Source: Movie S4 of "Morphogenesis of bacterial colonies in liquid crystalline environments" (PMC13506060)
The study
The authors grow nonmotile bacteria in nutrient medium containing disodium chromoglycate (DSCG), a nontoxic liquid crystal whose elongated molecular stacks tend to align in one direction, and ask whether such an environment affects how colonies grow and what shape they take.

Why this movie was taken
It is the companion to a movie in which the liquid crystal is washed out with LC-free liquid. Here the incoming fluid also contains 15 w/w% DSCG, so there is flow but the liquid crystal concentration stays constant. The cells are E. coli W3110 lacking flhDC (no flagella), with GFP throughout the cytoplasm (green), in LB with 15 w/w% DSCG. Single panel, confocal fluorescence. The paper describes the flow experiments in a sealed glass-bottom dish at about 30 °C. The printed clock runs from -40 to 508 min; the pump (2.5 µL/min) starts at t = 0, and a label reads PUMP OFF or PUMP ON. The frame interval is not stated; many frames in the file are repeats. Scale bar 30 µm.

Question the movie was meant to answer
How do the arrangement, shape and number of the cells change over time, before and during flow, when the liquid crystal concentration is held constant?

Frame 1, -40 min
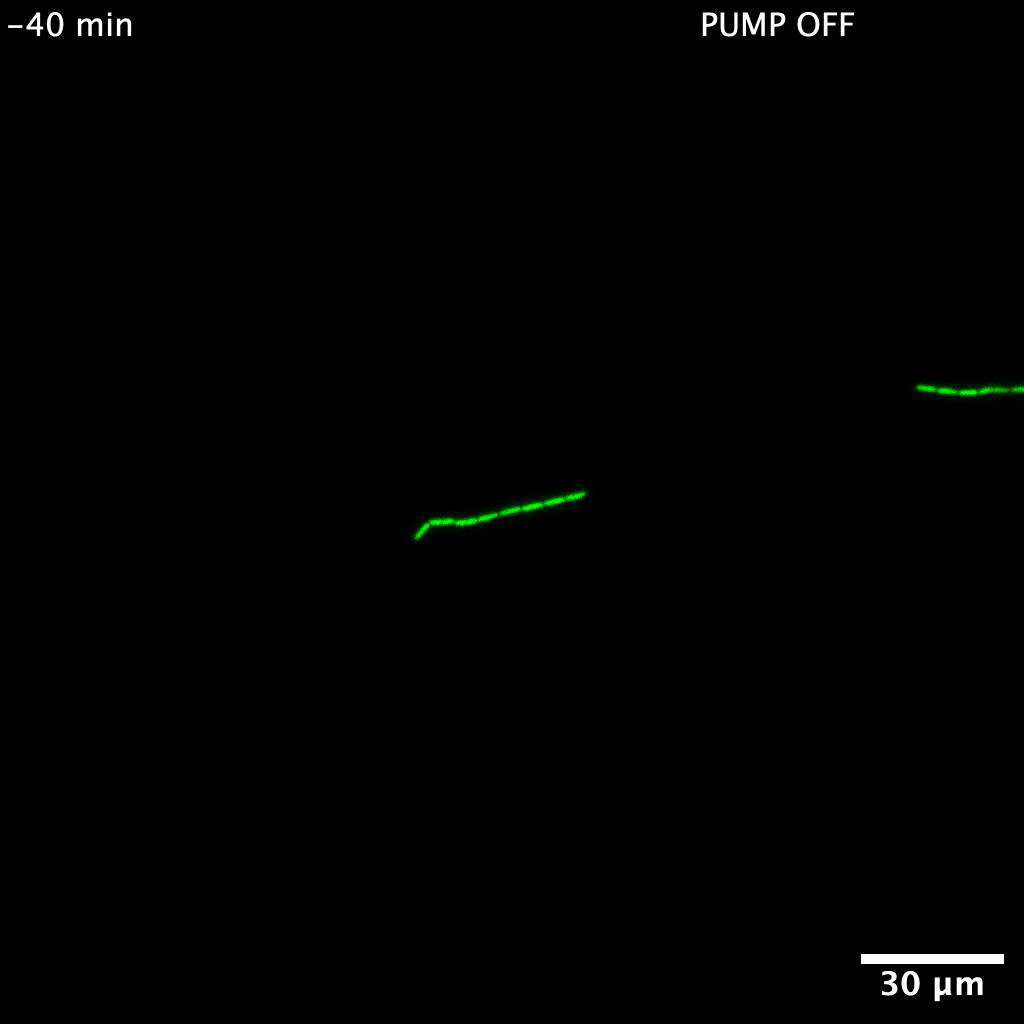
These E. coli cells grow by elongating along their long axis and dividing at mid-cell, so each division leaves two sisters pole to pole. Without flhDC they build no flagella and cannot swim, so in ordinary liquid sisters would normally separate and drift apart by Brownian motion. Here they share the medium with DSCG, whose stacked molecules resist bending away from their common direction. A rod disturbs that order least when it lies along the local alignment and end to end with its neighbour, so the elasticity of the liquid crystal probably holds sisters in line after division.

Before flow, the cells are already in that state: about eight rods of 4–5 µm form a single-file chain roughly 37 µm long, and a second chain runs out of view nearby. Cytoplasmic GFP dims at the junctions between rods, which suggests separate or nearly divided cells rather than one undivided filament. About eight cells would fit three rounds of division from one founder, though I cannot see that history. The chain is mostly straight, but its end cell is kinked, so the alignment is not perfectly rigid.

The pump will add flow at unchanged DSCG concentration, testing whether flow alone breaks chains or alters growth.

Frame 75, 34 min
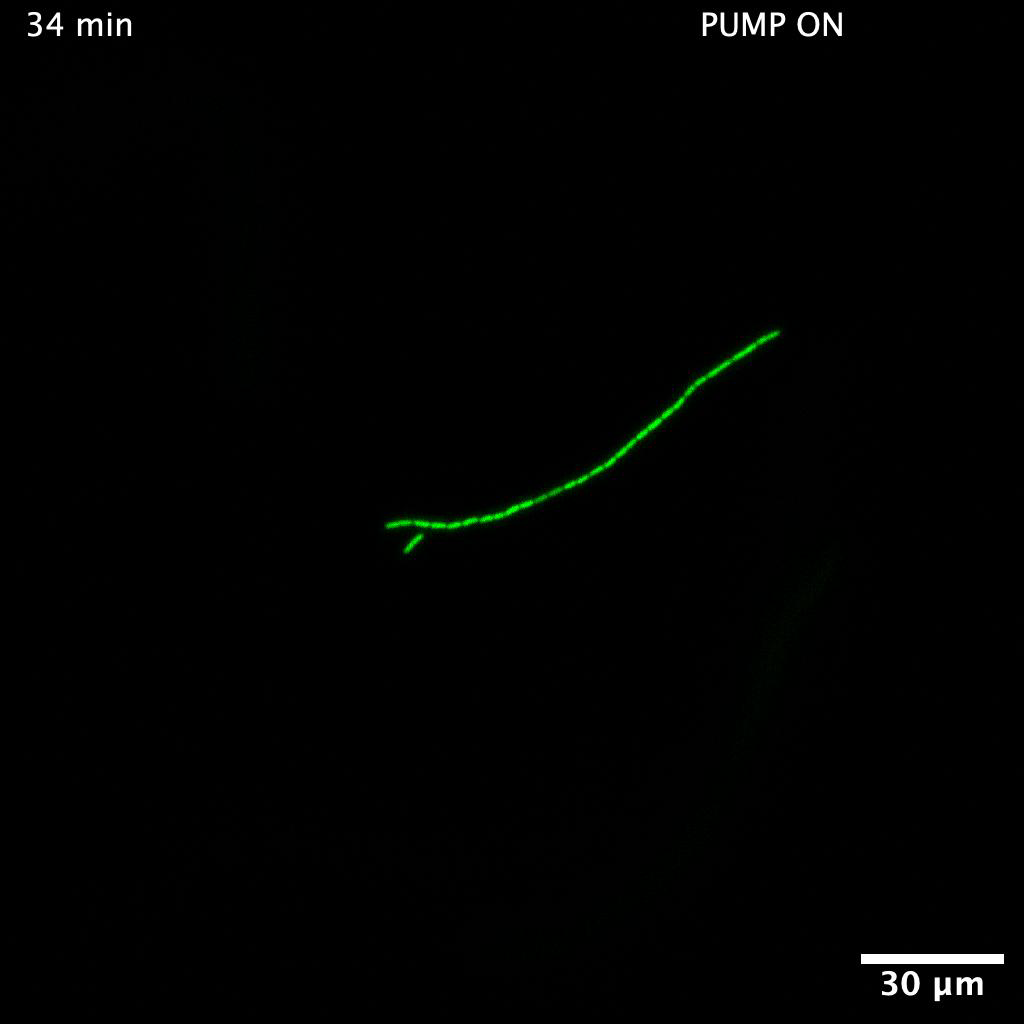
The cells keep elongating and dividing within the chain, and starting flow does not visibly slow them. The main lineage goes from about 37 µm at -40 min to roughly 60 µm just before the pump and nearly 100 µm now, a doubling time of about 50–55 min on both sides of t = 0. Individual rods stay short, so the lengthening means more cells, now about twenty, rather than filamentation.

The chain does yield at its weak point. Its kinked end steepened before flow, perhaps as growth loaded that junction; between 9 and 22 min a short rod piece broke off, and it remains beside the chain. Flow may have finished the break. The far half bends sharply by 22 min and is partly straighter at 34 min, probably through drag or realignment of the liquid crystal, yet its cells stay end to end. The second chain has left view, probably displaced by flow.

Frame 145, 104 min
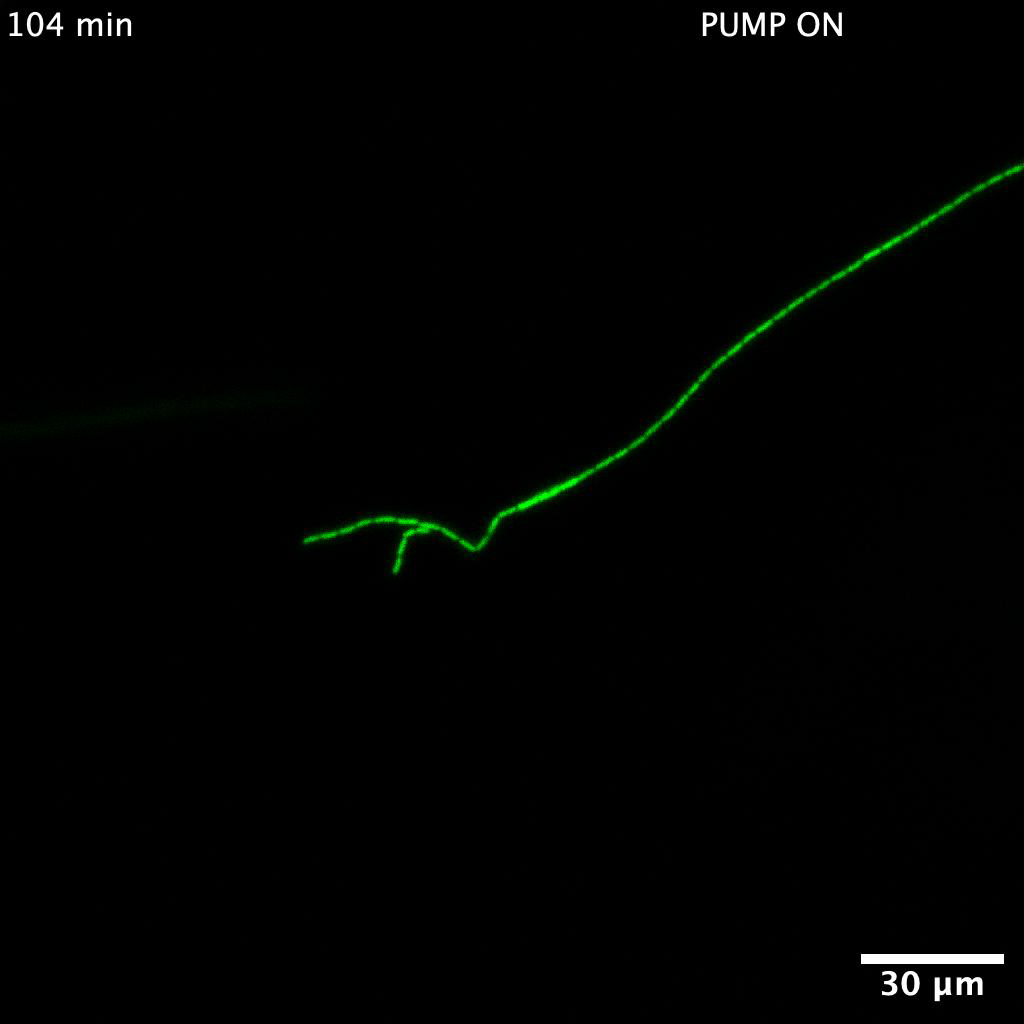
The cells keep dividing end to end under flow, so growth still lengthens the chain rather than widening it into a clump. The main chain goes from about 94 µm to roughly 145–150 µm at 69 min, a doubling time still near 50–55 min. By 81 min its far tip has left view, so the roughly 180 µm visible now is a minimum. Rods stay short with dim junctions, meaning more cells rather than filaments.

The older part of the chain no longer stays strictly single file. A side-by-side stretch appears near 57 min, is split into two strands at 69 min and lengthens into a brighter, doubled segment; probably a junction opened and the growing ends slid past each other. Beside it, the chain folds into a sharp V by 104 min. Growth against drag and liquid crystal elasticity would compress and buckle it there, though flow could contribute.

The broken-off rod has grown from about 4–5 to 13 µm, its lengthening end turned along the main chain, so detached cells also remain as a chain.

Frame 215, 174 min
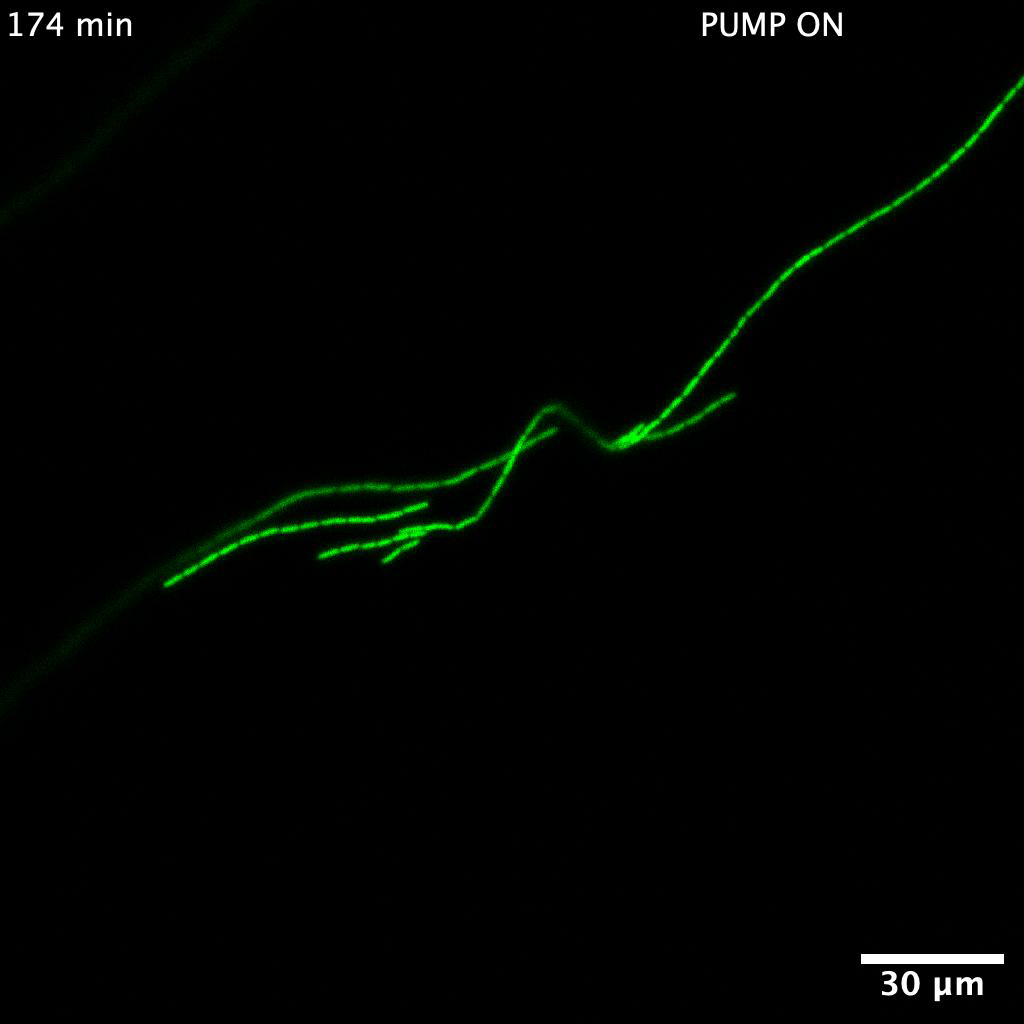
The cells keep dividing end to end, but the lineage now multiplies its chains by breaking as well as lengthening them. The broken-off piece splits by 116 min, and its short fragment roughly doubles to 8–9 µm by 174 min. The older arm grows from about 27–30 to nearly 60 µm and lies free beside its parent by 174 min. Its overlapping end near the branch suggests that the junction opened earlier.

The doubled stretch bows apart by about 126 min, and a free strand projects by 131 min and lengthens, supporting the idea that ends slid past each other. The V opens in those same five minutes, probably as compression was released or flow pulled on it. A new fold that leaves focus forms by about 167 min, so junctions act as reversible hinges.

Other long chains drift in, one sideways by 35–40 µm in 12 min. Elongation of the visible stretch could not carry it sideways so fast; flow, or growth of chain beyond the field pushing it, could. The chains move whole without dispersing, and released pieces settle near-parallel, as expected if liquid crystal elasticity still aligns them.

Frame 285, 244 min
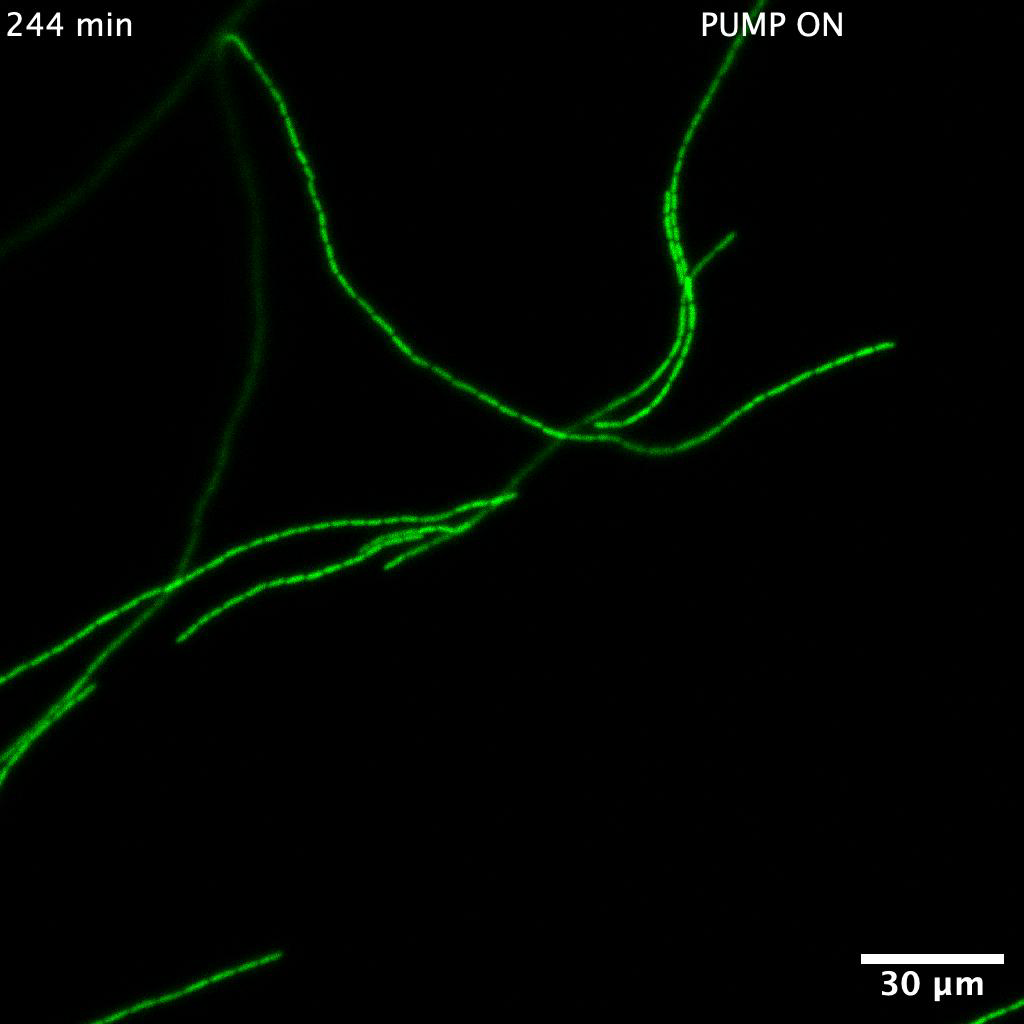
The cells keep elongating and dividing end to end, and this growth now buckles whole chains. The long drifting chain bows between its two crossings with other chains. That span goes from about 115 to 225 µm between 186 and 244 min, close to one doubling per 55–60 min, and the bow sharpens into a tall fold. Growth alone nearly accounts for the extra length, though cells may also slip through the crossings. Drag and liquid crystal elasticity probably resist straight extension, so the chain bends.

The fold seen at 174 min opens by 186 min, but the main chain then sags into a sharper bend. From about 227 min the bent stretch lifts out of focus, and it breaks between about 231 and 236 min. By 239 min the freed arm lies beside its parent, so realignment can be much faster than growth.

The free chain, about 60 µm before, now exceeds 115 µm and runs out of view. Under sustained flow at constant DSCG, rods remain short and chained, despite folding and breakage.

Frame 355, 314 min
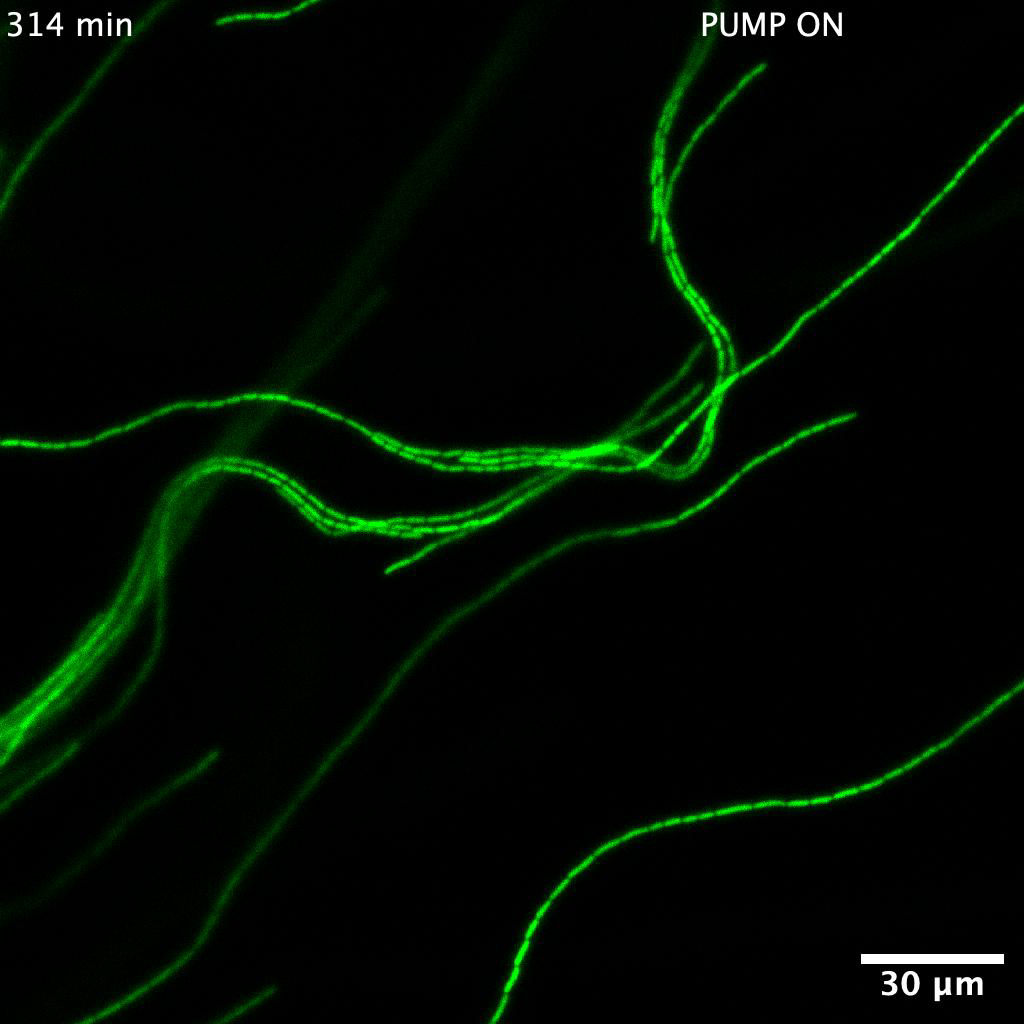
The cells still elongate and divide all along each chain, so a long chain pushes its tip ahead ever faster. A single chain running alone through open medium shows this: its tip advances about 18 µm in the first 12 min and 37 µm in the last. That doubling in just under an hour fits the earlier growth rate, although most of the chain lies out of view and flow may help it along.

Growth also keeps loading the bends. The tall fold gives way between 249 and 250 min, not at its apex, which has risen out of view, but at a junction partway down one limb. The cells there step sideways at 249 min, and a minute later two free ends have sprung apart, one swinging more than 20 µm. Recoil that fast suggests stored bending was released. A smaller loop forms by 279 min and opens by 302 min, leaving free ends beside neighbouring strands.

These strands now gather into parallel, two- to three-cell-wide bundles, and one bundle arches as a unit by 314 min. Liquid crystal elasticity or depletion attraction probably holds them together. Rods stay short and chained under sustained flow.

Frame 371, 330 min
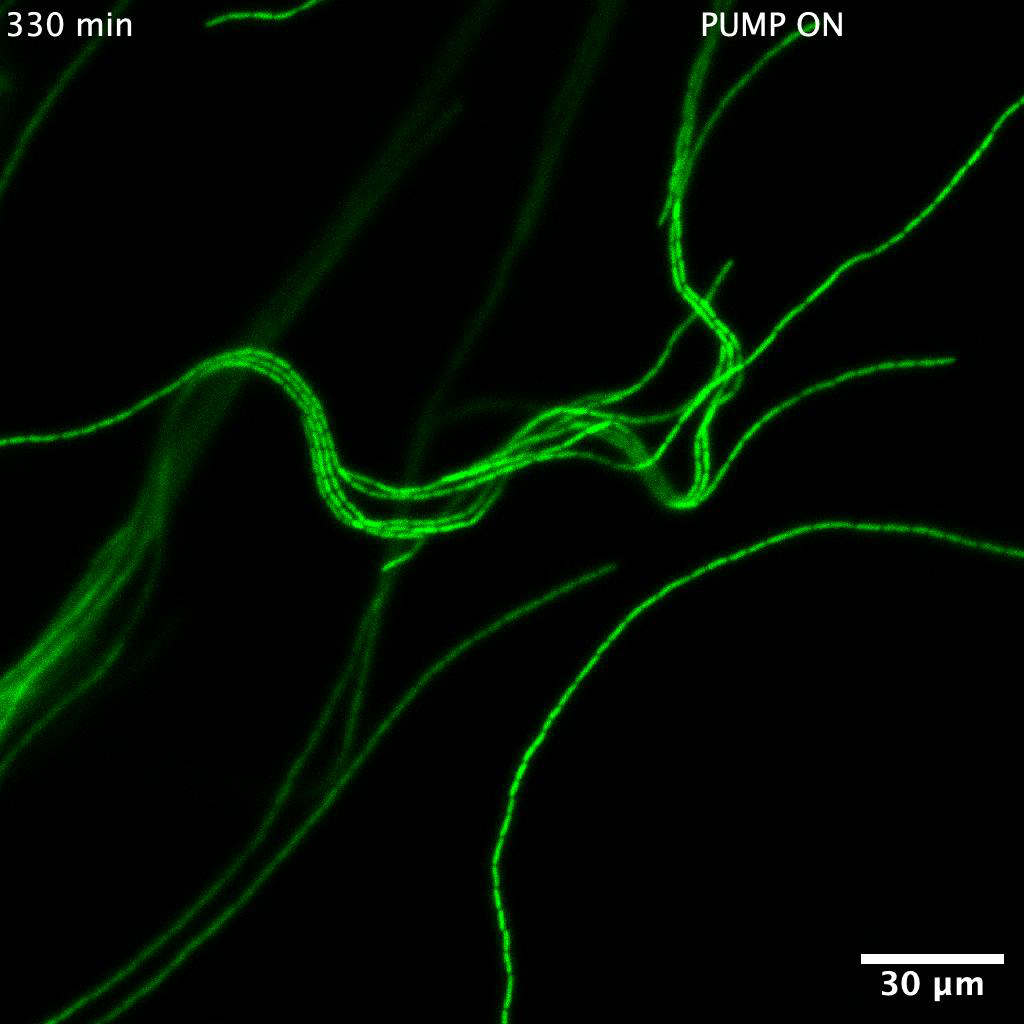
The cells' continued growth pushes chains sideways into contact, and touching chains then align side by side. The arched bundle rises about 12 µm until its crest meets the neighbouring chain near 322 min, and both have moved on to about 22 µm by 330 min. From the crest the contact spreads down the limb by 330 min, leaving a gap lower in the bend and about four parallel files of cells above it. That progressive closing supports an attraction, from liquid crystal elasticity or depletion, although compression by growing chains could also press them together.

The lone chain on the open side stays single file and bows more than 50 µm toward the network, perhaps because its growth is resisted along its length, perhaps because flow carries it. Another chain's tip advances about 110 µm in 16 min. Growth alone would require roughly 500 µm of chain behind it at the earlier doubling rate, so flow or whole-chain sliding may contribute. Rods remain short and end to end, so flow still has not undone chaining.

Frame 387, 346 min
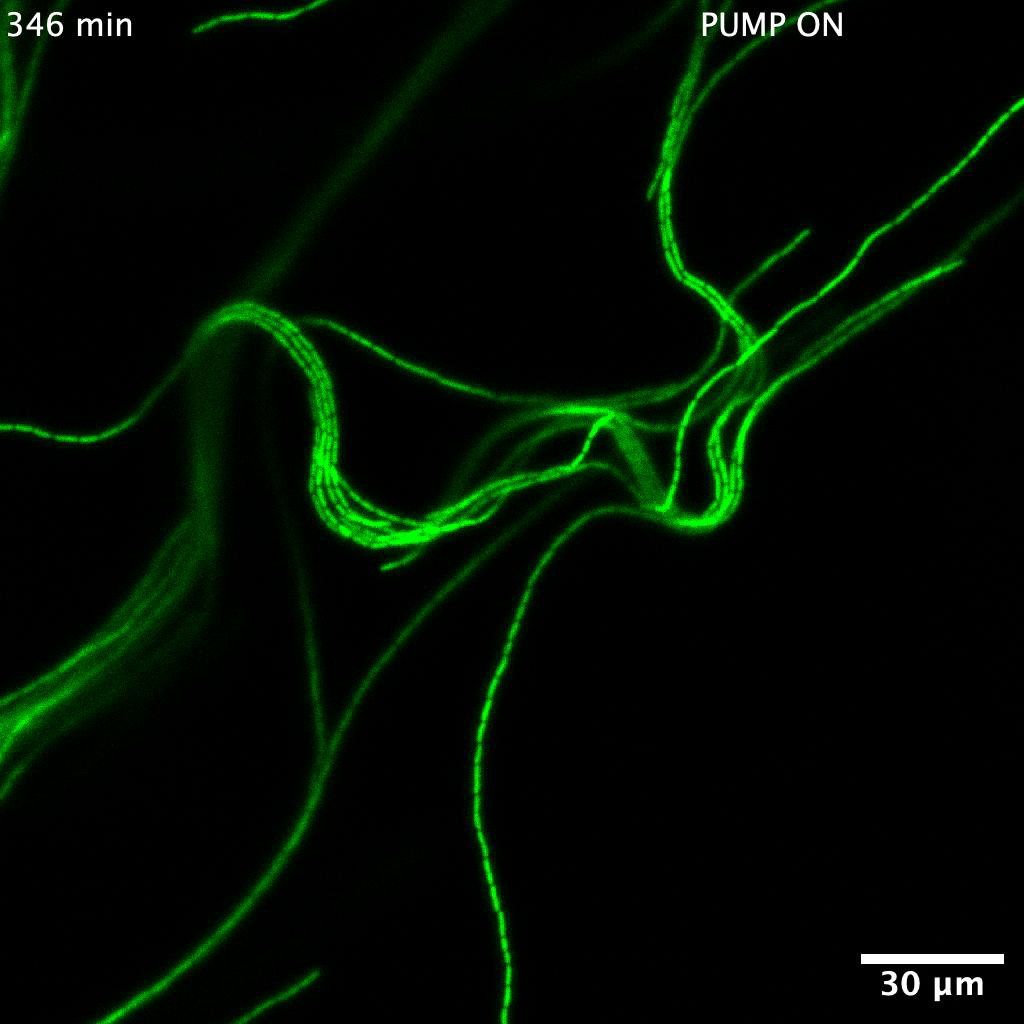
Neighbouring chains now zip together along their lengths, as would be expected if the liquid crystal or depletion forces lower the energy of chains lying side by side. The lone chain swings in until it touches the base of the neighbouring fold at about 335–338 min. From there it bends to follow the fold's tight U, and its outer part comes to lie parallel to another chain by 346 min. Compression alone would hardly make it adopt that curve, so this strengthens the case for attraction. The first swing, tens of micrometres within minutes, is probably flow or release of growth compression, because attraction should act only at close range.

Two deeper chains also close from an open Y into one shared line within about 5 min. The gap low in the arched bundle mostly shuts by 338 min, leaving four or five parallel files. Elsewhere a strand bows about 28 µm toward the bundle as its cells come into focus. Rods remain short and end to end, so flow at constant DSCG is rearranging chains without dispersing their cells.

